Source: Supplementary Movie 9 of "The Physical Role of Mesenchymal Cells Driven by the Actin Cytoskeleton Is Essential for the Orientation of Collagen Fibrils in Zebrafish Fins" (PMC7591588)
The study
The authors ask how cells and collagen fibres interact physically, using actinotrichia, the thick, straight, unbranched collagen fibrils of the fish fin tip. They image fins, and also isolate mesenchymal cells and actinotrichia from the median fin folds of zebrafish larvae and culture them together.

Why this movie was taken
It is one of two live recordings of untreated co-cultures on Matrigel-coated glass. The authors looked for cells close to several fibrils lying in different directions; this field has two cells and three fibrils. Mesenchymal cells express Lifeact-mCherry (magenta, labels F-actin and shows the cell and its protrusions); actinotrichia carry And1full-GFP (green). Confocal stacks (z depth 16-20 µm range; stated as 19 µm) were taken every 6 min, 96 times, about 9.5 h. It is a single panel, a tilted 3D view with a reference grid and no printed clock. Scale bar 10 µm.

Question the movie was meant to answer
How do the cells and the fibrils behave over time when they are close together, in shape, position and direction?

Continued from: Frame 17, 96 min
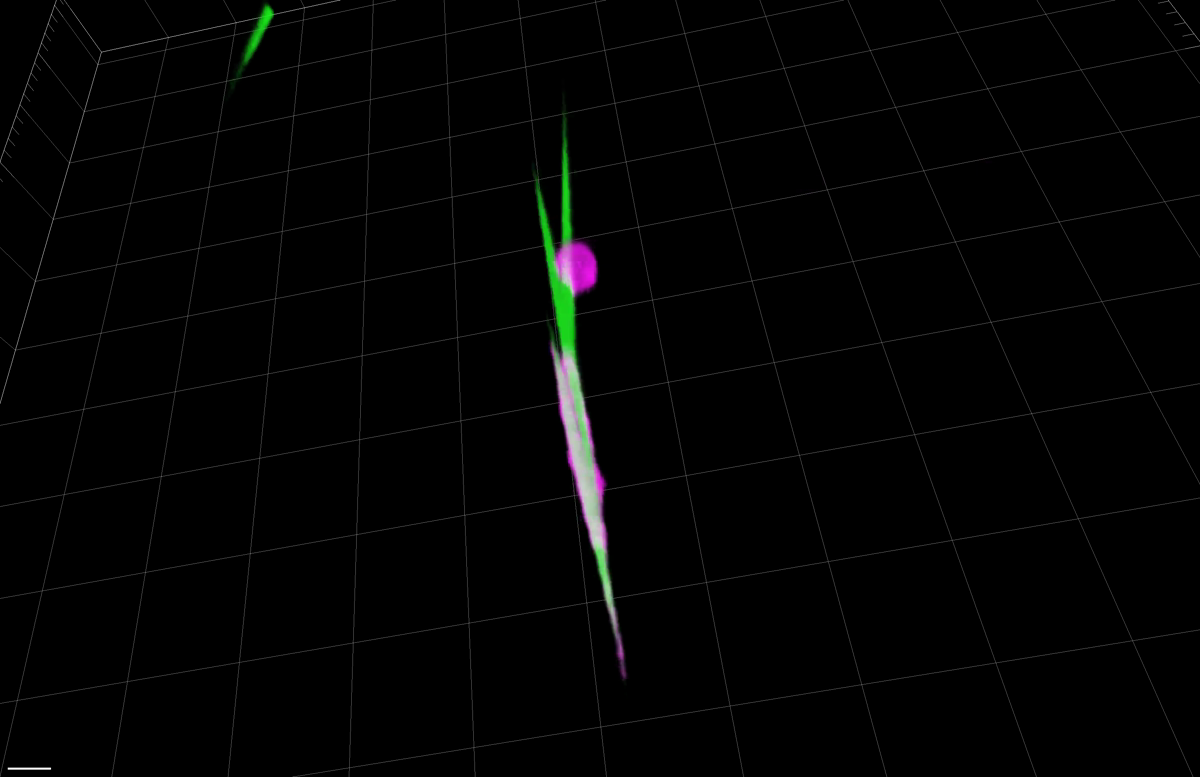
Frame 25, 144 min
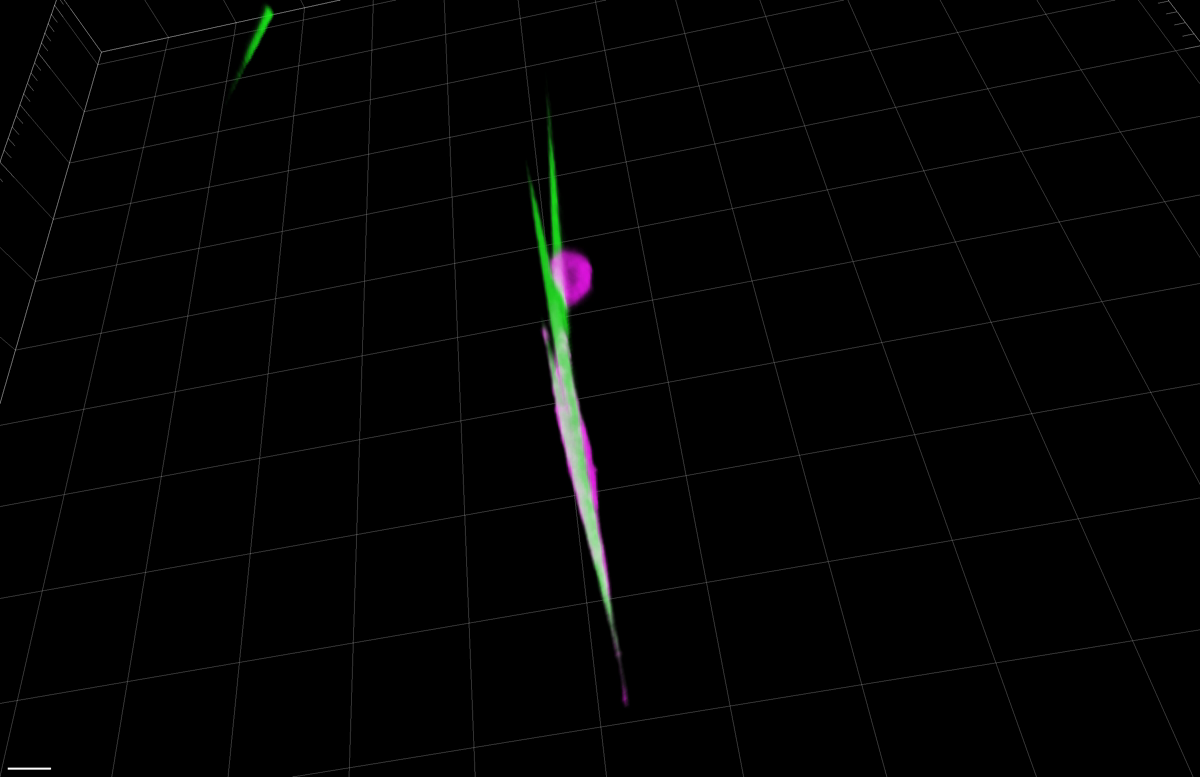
The lower cell is now lengthening at both ends along the bundle, bringing it closer to its neighbour. Its far tip advances steadily, by about 6 µm, as a very thin Lifeact-positive process that appears to extend past most of the And1 signal, so it is probably finding support on the substrate. Its opposite end moves up the collagen, and Lifeact appears near the short rod's upper end at 144 min. The flank bulge flattens into a long ridge, as if cell material is being redistributed along the bundle.

The long rods' fork narrows again, from about 7 to 4 µm in projection, mainly after 126 min as the longer rod swings inward. The wedging I suggested at 96 min is therefore not sustained. Renewed gripping by the lower cell could pull the rods together, but rolling could contribute.

The upper cell shifts about 2 µm toward its neighbour and flattens against the collagen. Its dimmer centre and bright rim suggest mainly cortical actin, with little sign of spreading.

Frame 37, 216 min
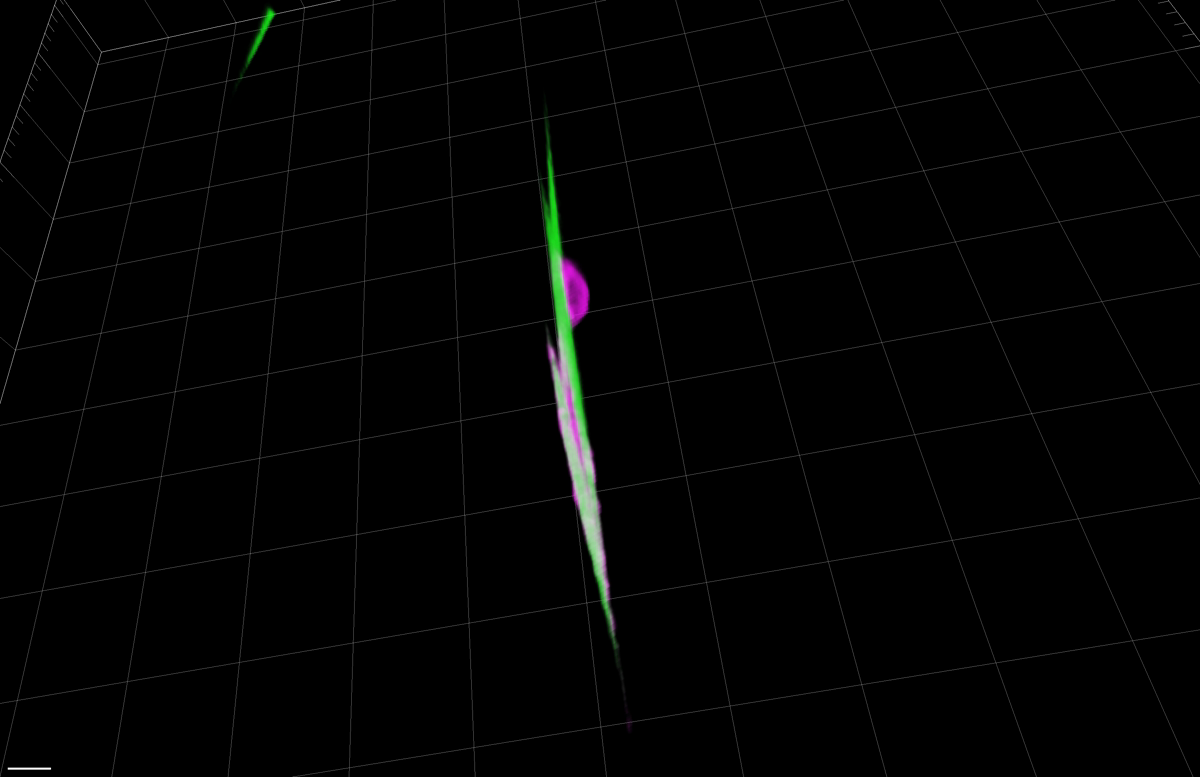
The two long fibrils are being brought almost into one line, and the upper cell resumes creeping toward its neighbour. Their fork closes gradually from about 4 to 1-2 µm in projection, mostly because the shorter-tipped rod swings inward. That rod's tip also moves about 5 µm toward the lower cell, while the longer tip hardly shifts lengthwise. The upper cell moves about 5 µm the same way, so it may be travelling with, or pulling, the shorter-tipped rod as it slides past the longer one. After 180 min the cell flattens and lengthens from about 19 to 23 µm. It is probably spreading its adhesions along a single collagen surface now that the fork has gone.

The lower cell is rearranging its grip more than lengthening. Its outer ridge shrinks, with a small bulge at 192-204 min that is gone by 216, leaving bare fibril on that flank, while Lifeact forms a streak between the short rod and the long pair. Rolling could produce both this and the closure.

Its far process creeps on but loses Lifeact, and faint And1 now shows there, so the process I thought was beyond the collagen is probably fibril-supported.

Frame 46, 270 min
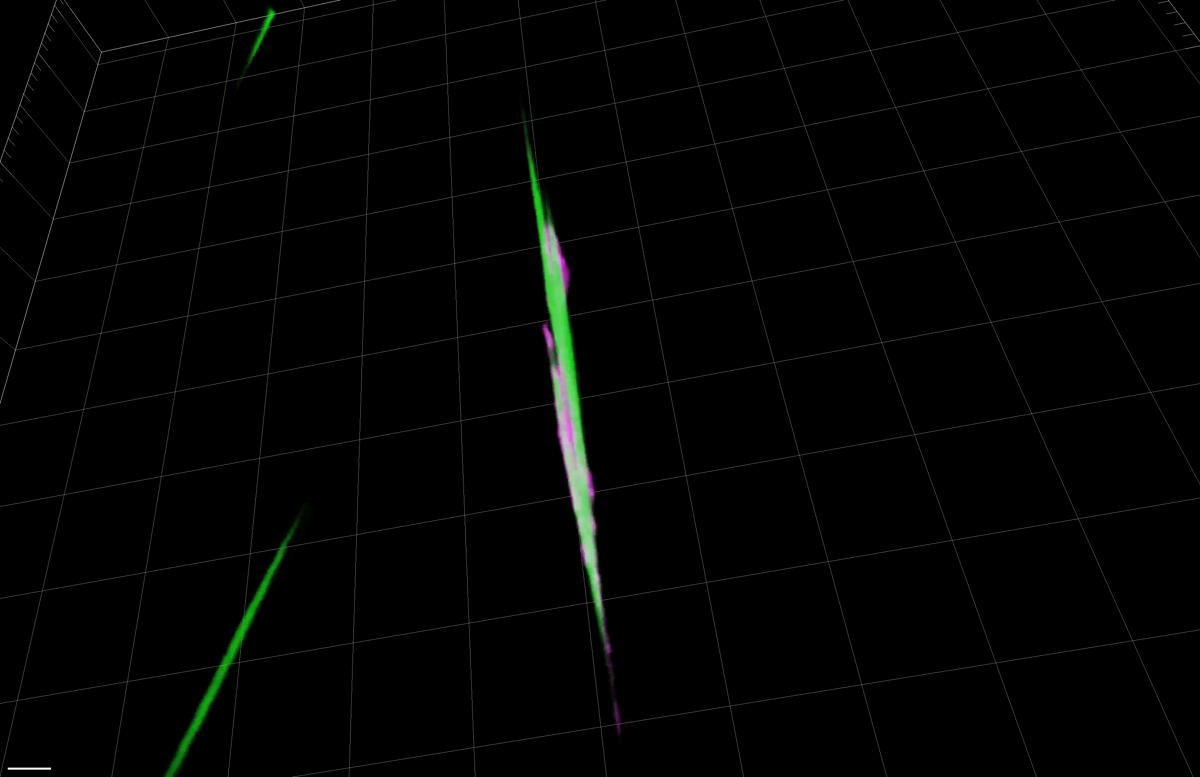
The upper cell is changing from a dome beside the bundle into a flattened cell lining its fibrils. Its creep toward its neighbour has stopped: a thin edge of Lifeact first advances toward the fibril tips while the end facing the lower cell hardly moves until about 240 min, so the cell lengthens in one direction rather than crawling back. From about 240 min its bulge shrinks and the bulk of its Lifeact follows, the free end gaining roughly 10 µm in all. By 270 min Lifeact overlaps And1 along the shorter-tipped rod, leaving only a low bulge. It is probably spreading its adhesions and redistributing its cortex along the collagen.

The longer rod's tip swings about 5 µm outward, and the shorter tip now emerges on its other side, next to the cell. The near-single line I described at 216 min was therefore partly a crossing. The cell may be pulling the shorter rod across, but rolling of the bundle would also swap the tips and turn the dome out of view.

The lower cell's near end extends or brightens a few micrometres up the collagen, while Lifeact returns to its far process with little net gain in reach. The loose fibril appearing abruptly nearby has probably drifted in.

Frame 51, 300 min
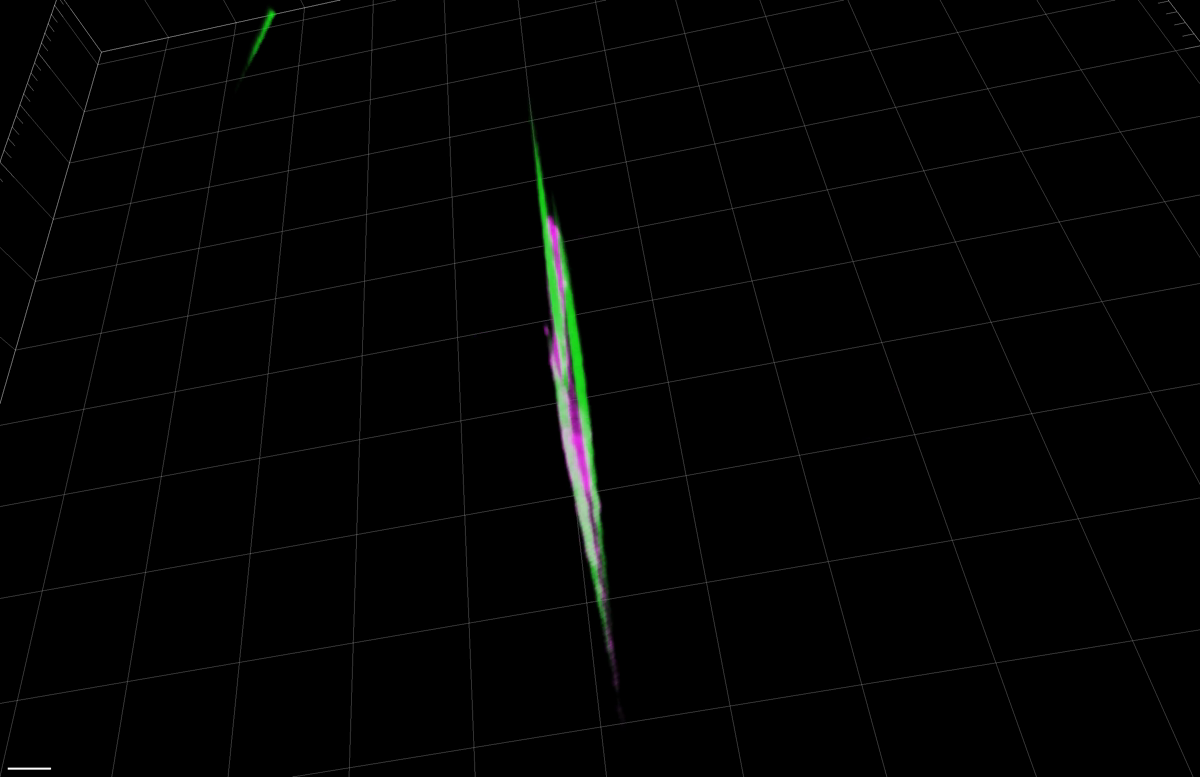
The upper cell is now a thin strand lodged between the two long fibrils, rather than lining the shorter-tipped rod alone as I suggested at 270 min. Its last flank bulge is gone by about 282 min, its free end gains only about 2 µm, and its Lifeact sharpens into a streak running down the groove between the rods. It is probably adhering to collagen on both sides, which would flatten it and draw it out.

The lower cell shows a similar change: its flank bulge disappears after 288 min and its brightest Lifeact forms a streak in the same groove, so the two cells now almost meet and their boundary is unclear. Because this seam opens along much of the bundle together, rolling could reveal it without the cells moving in.

The lower cell's far process dims and perhaps withdraws a few micrometres, while its process near the short rod's upper end thins to a small remnant. The longer rod's tip swings inward about 2 µm, mostly after 288 min.

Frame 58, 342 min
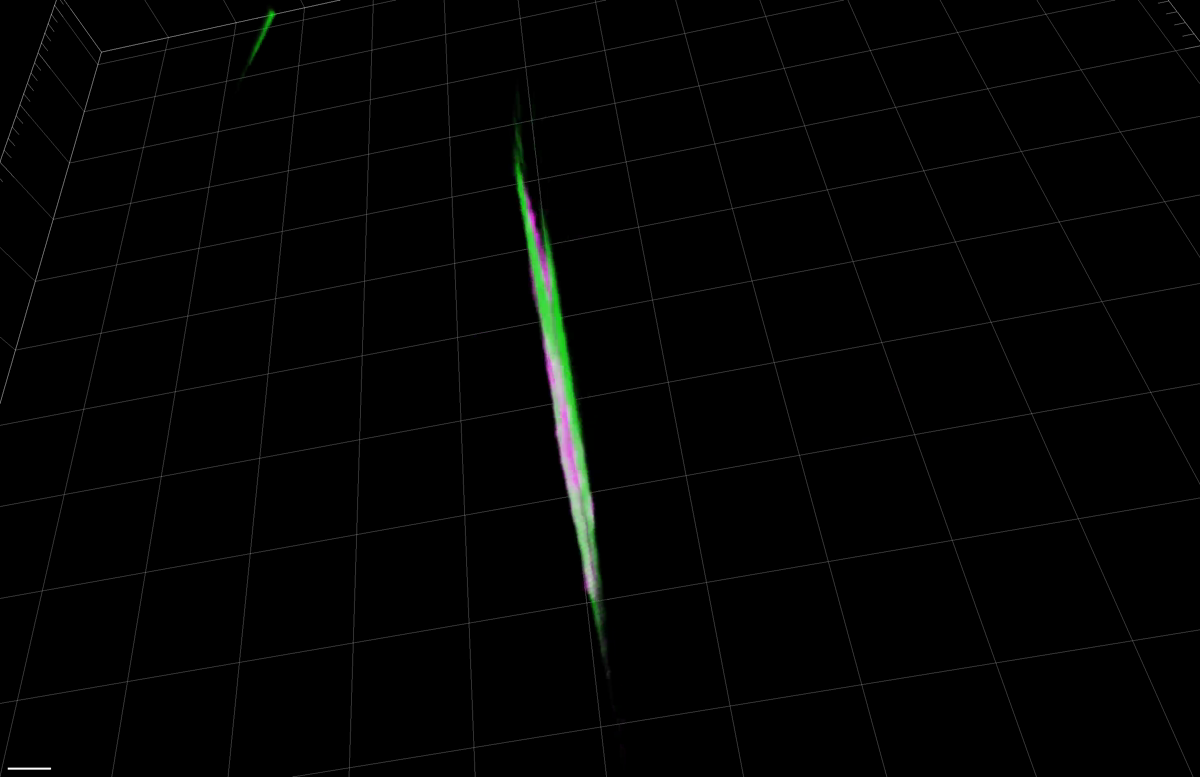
The upper cell keeps lengthening along its collagen, and then the upper half of the bundle swings sharply while its lower end stays in place. Between 300 and 324 min the cell's Lifeact front advances about 10 µm toward the fibril tips, as a thin strand that probably uses the rods as its track. The longer rod meanwhile swings 2-3 µm across the shorter one, closing their fork, and a low Lifeact bulge appears on the cell's opposite flank before flattening.

Within the next 12 min the longer rod's upper part swings back by about 8 µm, whereas the bundle at the lower cell moves only about 1 µm. The distant fibril stays still. The rods therefore pivot about their lower end, where they are probably still held by the lower cell or the substrate, rather than slipping bodily. A sharp bend beside the upper cell at 336 min is gone by 342, so it may be motion during the stack rather than flexible collagen. Sudden release of adhesions under tension, rolling or passive drift could cause this swing. By 342 min the fork has reopened with the upper cell's tapered end inside.

The lower cell's groove streak gives way to broader overlap, and its side process joins the bundle outline. The seam at 300 min was therefore probably exposed largely by rolling.

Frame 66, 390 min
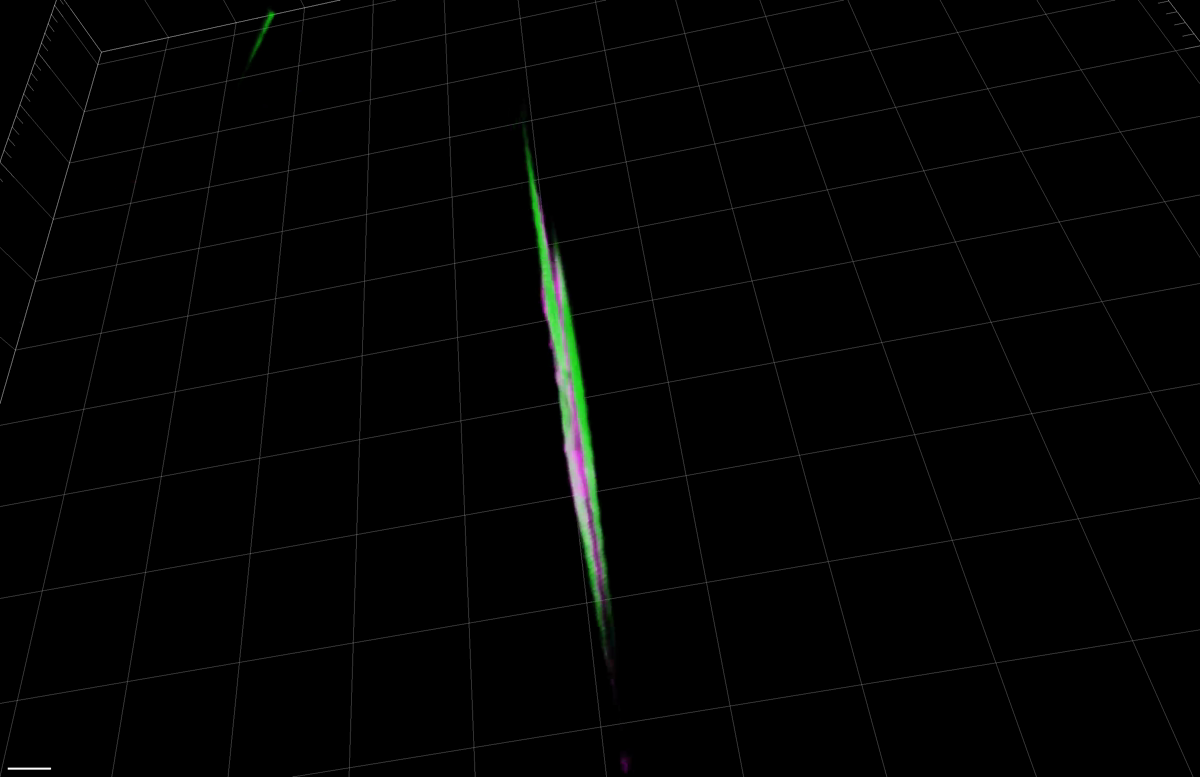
The two cells and their fibrils stay bound as one narrow bundle after the swing, but the rods are now sliding past each other inside it. The shorter-tipped rod's free end draws back by roughly 10 µm toward the lower cell, farther than the longer rod's, and two separate strands now show near the bundle's lower end, where only one was visible before. Fading And1 makes faint tips look shorter, but it cannot add a strand, so some real sliding is likely. Cell traction along the collagen could drive it, although passive motion could contribute. The upper part also drifts 3-4 µm back sideways, while the distant fibril stays put.

The upper cell draws its brightest Lifeact back from the fork's mouth by 10-15 µm, at least as far as the shorter rod moves, leaving a thin strand along the longer rod. Lifeact now lies in the groove and on that rod's opposite flank, and overlaps the shorter tip. The cell is probably shortening while straddling the collagen.

The lower cell's small flank ridge at 348-366 min flattens again, and by 390 min Lifeact reforms a groove streak. That streak's return after 300 min favours repeated rolling, perhaps with actin remodelling, over steady growth between the rods.

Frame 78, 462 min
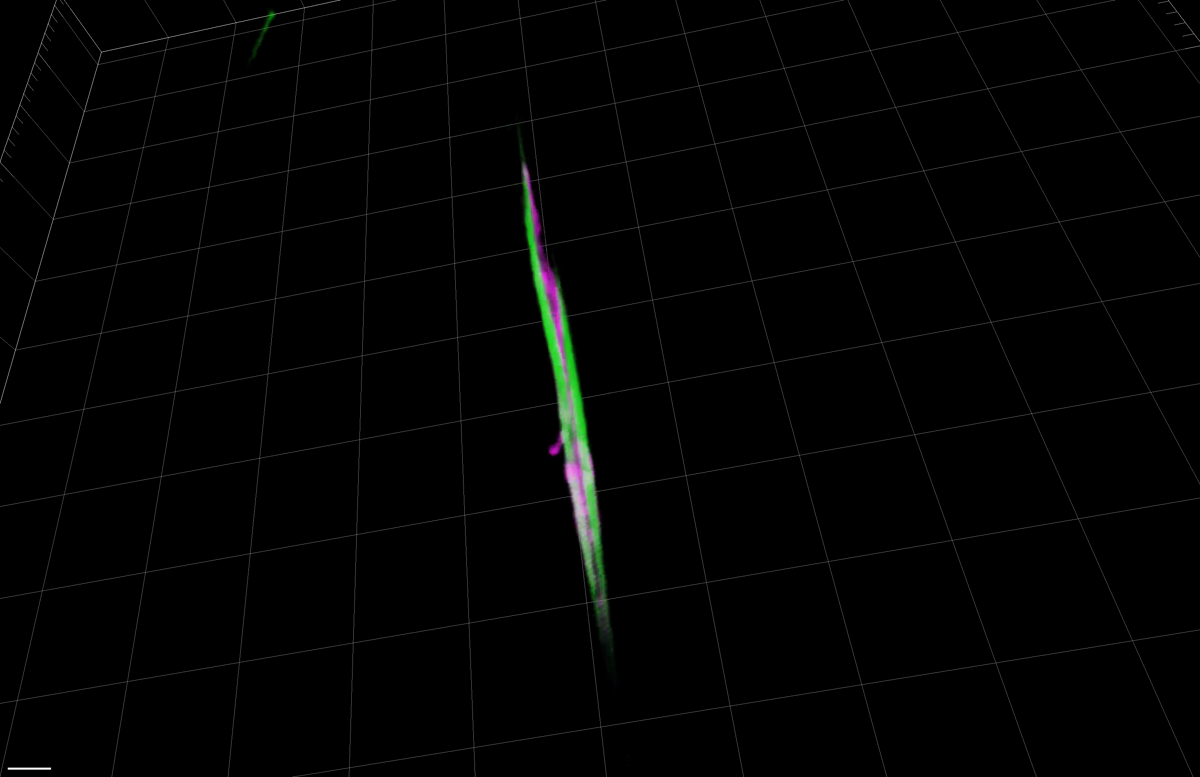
The upper cell has switched from shortening to reaching out along the collagen, so the retraction I described at 390 min was temporary. From about 414 min Lifeact builds up again at the mouth of the fork, forming a thick wedge by 438 min. A narrow strand then advances along the longer rod, mostly after 450 min, ending more than 10 µm farther out and close to the rod's visible tip. This is probably an actin-driven protrusion using the rod as its track. The shorter-tipped rod slides roughly 10 µm farther the opposite way, which is what traction from a cell reaching outward along one rod and gripping the other would do, though fading, drift or rolling could contribute.

The longer rod's upper part is not still during this: it swings about 9 µm outward between 396 and 426 min and returns partly. A slight bend appears beside the strand by 456 min, perhaps from cell pulling.

The lower cell gathers Lifeact into a broader swelling over the bundle from about 432 min, with no clear gain in reach, probably by redistributing its cortex. A small Lifeact-positive knob beside it at 462 min could be a bleb, but loose fragments nearby make captured debris more likely.

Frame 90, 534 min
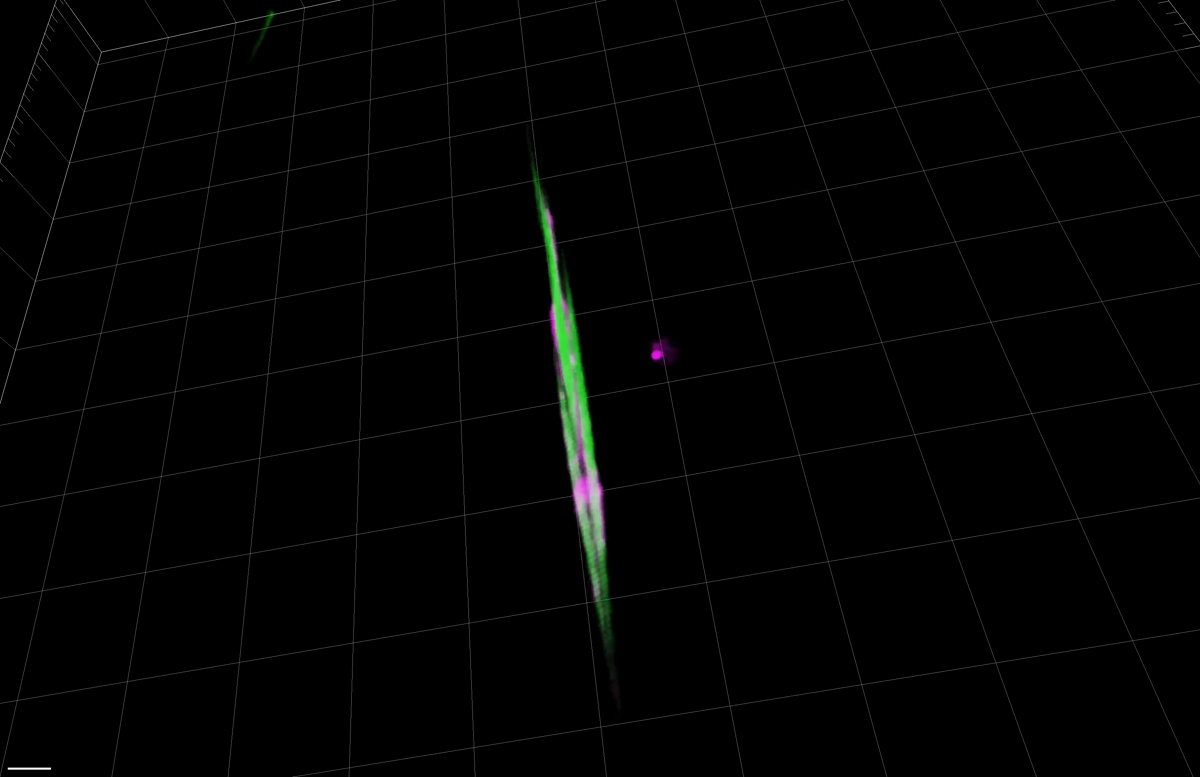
The upper cell does not keep its forward reach: its strand along the longer rod has shortened by nearly 20 µm, although the rod's visible tip stays exposed at nearly the same distance. The protrusion was probably a reversible probe whose adhesions did not hold, with the actin later withdrawn or dismantled.

Before that, the longer rod's upper part swings about 5 µm outward by 504 min, opening the fork around a thick Lifeact wedge. The wedge turns patchy at 510 min and is mostly lost from view by 522, as the rod swings back by as much as 9 µm between 516 and 528 min. The cell may have pried or braced the fork, then let go. However, Lifeact appears on the bundle's opposite flank by 528-534 min, so rolling probably hides part of the cell and contributes to the swing.

The lower cell keeps its place, and its broad swelling becomes a compact Lifeact-rich band across the collagen, probably from cortical remodelling. The knob beside it is gone by 468 min, which fits passing debris, although a retracted bleb remains possible. Overall alignment persists while the cells' grip on the bundle keeps changing.

